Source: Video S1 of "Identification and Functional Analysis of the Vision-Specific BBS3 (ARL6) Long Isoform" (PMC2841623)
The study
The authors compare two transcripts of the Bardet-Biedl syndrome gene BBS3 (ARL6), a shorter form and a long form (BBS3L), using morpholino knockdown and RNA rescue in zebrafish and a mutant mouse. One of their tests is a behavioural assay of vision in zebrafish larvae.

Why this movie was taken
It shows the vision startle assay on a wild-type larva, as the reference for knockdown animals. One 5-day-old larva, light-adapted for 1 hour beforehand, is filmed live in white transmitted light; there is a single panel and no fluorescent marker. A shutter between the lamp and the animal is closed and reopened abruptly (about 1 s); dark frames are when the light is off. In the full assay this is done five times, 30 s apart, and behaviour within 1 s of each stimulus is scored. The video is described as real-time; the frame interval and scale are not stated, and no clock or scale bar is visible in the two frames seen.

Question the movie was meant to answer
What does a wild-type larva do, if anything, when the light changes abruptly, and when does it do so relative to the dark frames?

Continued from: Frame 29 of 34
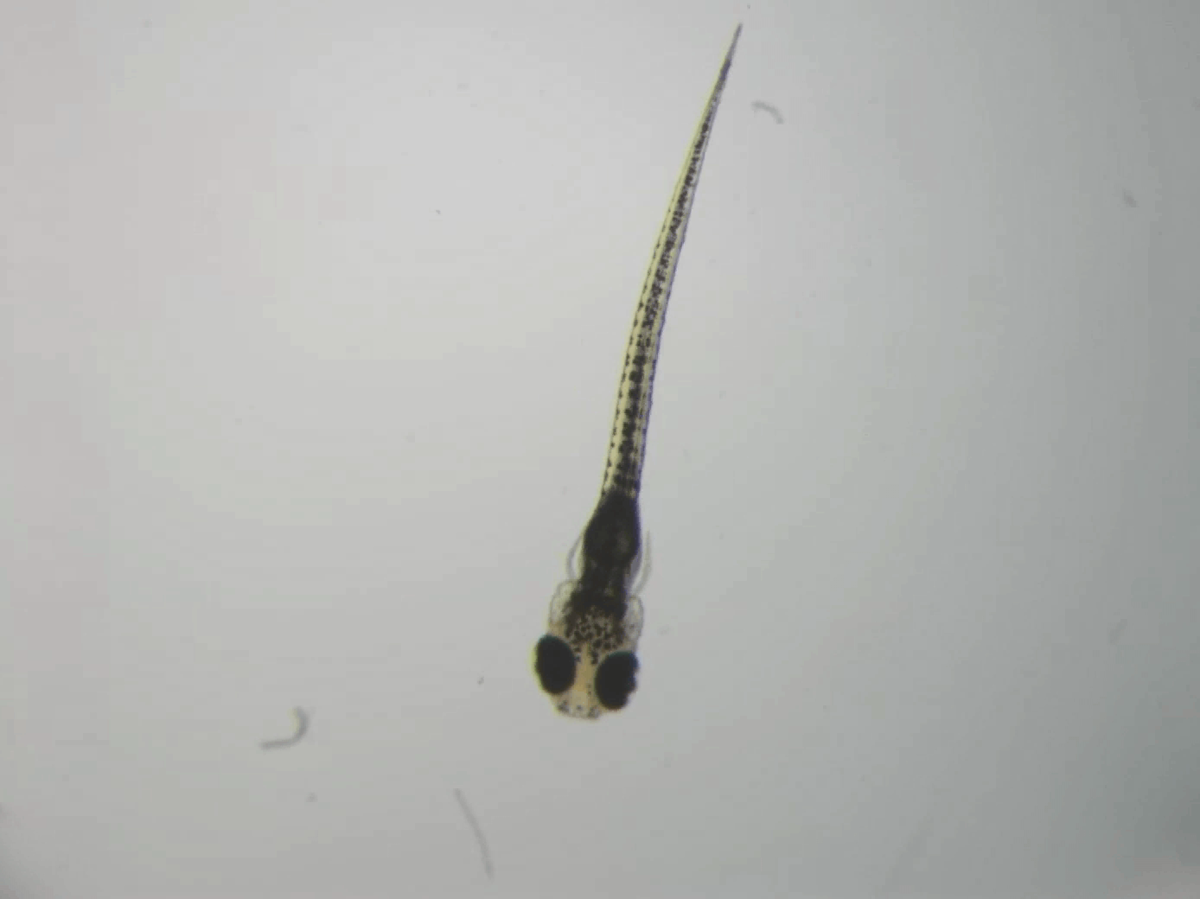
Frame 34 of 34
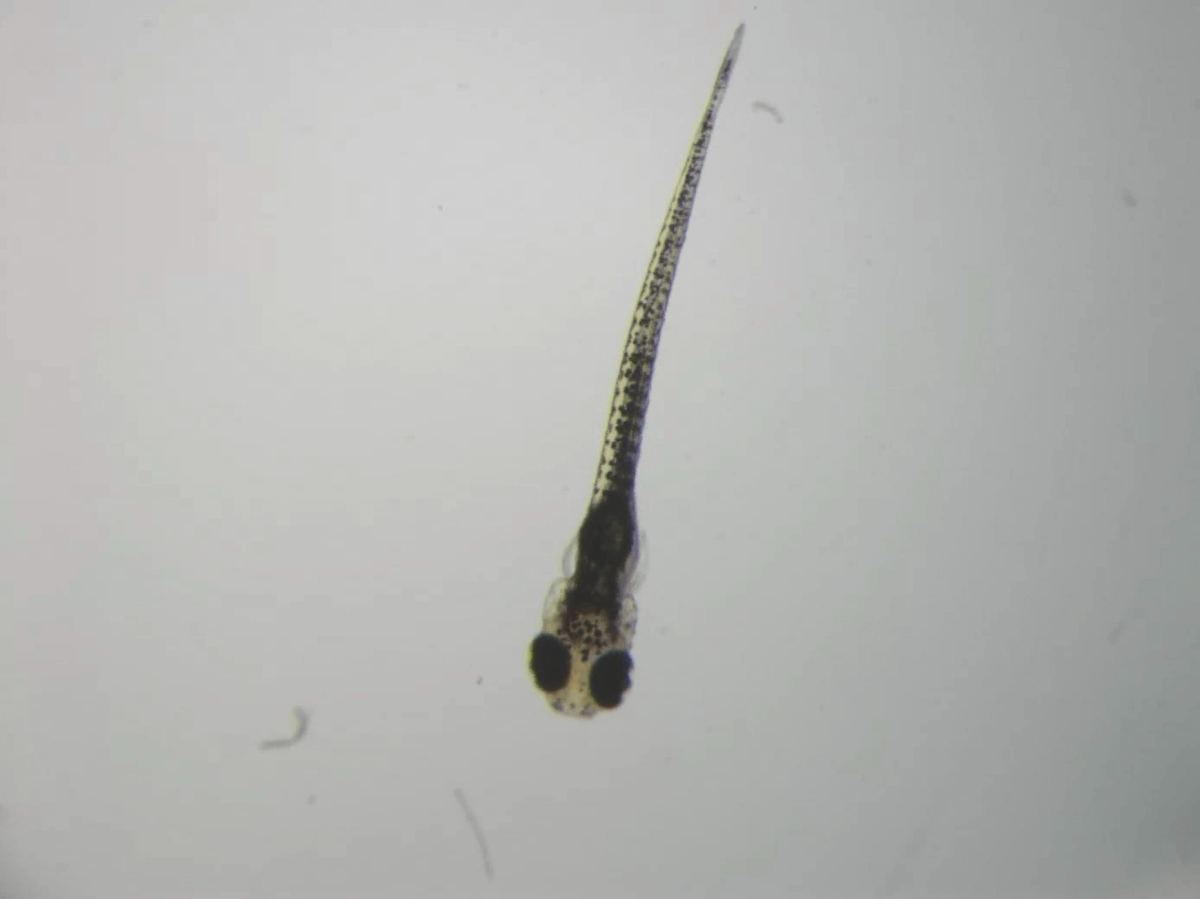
The larva remains at rest after its turn, with no new bout. Its tail tip holds its place while the head and front trunk creep to the animal's right by under one percent of body length. That is too little for a swim stroke and probably reflects drift, small fin adjustments or the last passive relaxation. The pectoral fins stay close to the flanks.

The tail's pigment stripes, nearly superimposed before, separate gradually from about frame 31, which suggests a slight roll of the transparent tail. The eyes still show fairly evenly, so balance is not lost; vestibular reflexes would normally correct a larger tilt.

The sequence thus ends with one large reorientation followed by quiet. A single brief discharge of turn-commanding hindbrain neurons could explain it. The only turn in the movie came just after the dark period ended, which makes a visually evoked startle likely for this wild-type fish. Whether light onset or the preceding darkness released it, and whether it would recur on repeated trials, this one sequence cannot show.

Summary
In a larva, vision can drive escape through a chain: photoreceptors report a light change, retinal output reaches brainstem turn-commanding neurons, and spinal motor neurons contract trunk muscle on one side. Only the motor end is visible here. Times are frame numbers; if the dark period lasted about 1 s, frames are roughly a quarter second apart.

Under steady light (frames 1–16) the trunk stayed straight and the larva made no swim bout. It made only small movements: a possible fin adjustment near frame 3, then, at frames 13–14, both eyes rotating together to its left with a brief pectoral fin swing. Frames 17–20 are dark. At frame 21, the first after the light returned, the larva still faced the same way, but its fins were beating and its body had backed up slightly. By frame 22 it had bent deeply to its left, turning its head about 125 degrees, probably through strong left axial contraction. By frame 23 the tail had uncurled and the body had advanced modestly. The remaining curve eased through frame 29, and no new bout followed by frame 34.

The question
The wild-type larva made one large left turn with a short advance, then rested. The turn came after the light was restored, between frames 21 and 22, within two frame intervals of reopening. No large turn was completed during the four dark frames, because heading was unchanged at frame 21; smaller movements in the dark would be hidden.

The trigger is less certain. The timing favours a startle to light onset, since light flashes evoke C-starts after about 0.18 s on average, whereas dark flashes evoke O-bends after about 0.4 s (PMC8599482). The large angle favours a late answer to darkness, because the first turn after light-off is typically large and the first after light-on is smaller (PMC3971168). A chance bout is possible but unlikely after a quiet baseline. In the companion film, a bbs3L-knockdown larva also received four dark frames and made no turn in the 12 lit frames before a needle appeared, then moved away after the needle approached. That contrast supports a visual cause, but it is one animal of each kind.

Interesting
1. The eyes and fins moved together at frames 13–14, without trunk bending. The knockdown larva made similar paired eye rotations with its fins folded, so the coupling is not obligatory. The saccade here was to the left, as was the later turn; larvae often pair saccades and turns of the same side (PMC7618497), and a hindbrain turning region biases swim direction (PMC4841782). The movements are clear, but a link to turn direction is a guess. Tracking eye position before many light changes would test whether gaze predicts the side of the turn.

2. The larva beat its fins and backed up just before the turn (frame 21). In startles to sound, opening of both fins is usually the first act of long-latency C-bends and absent from short-latency ones (PMC3281131), so this may be the start of the response. I am confident of the displacement, not of its cause. High-speed infrared filming through the dark period would time it; fin removal would test whether it shapes the turn.

3. The body straightened slowly after the turn (frames 23–29), and the tail stripes separated from about frame 31. This suggests passive recoil, then a slight roll. Recoil is moderately likely and the roll less certain. Axial motor recordings would separate relaxation from active contraction; side-view filming would test the roll.

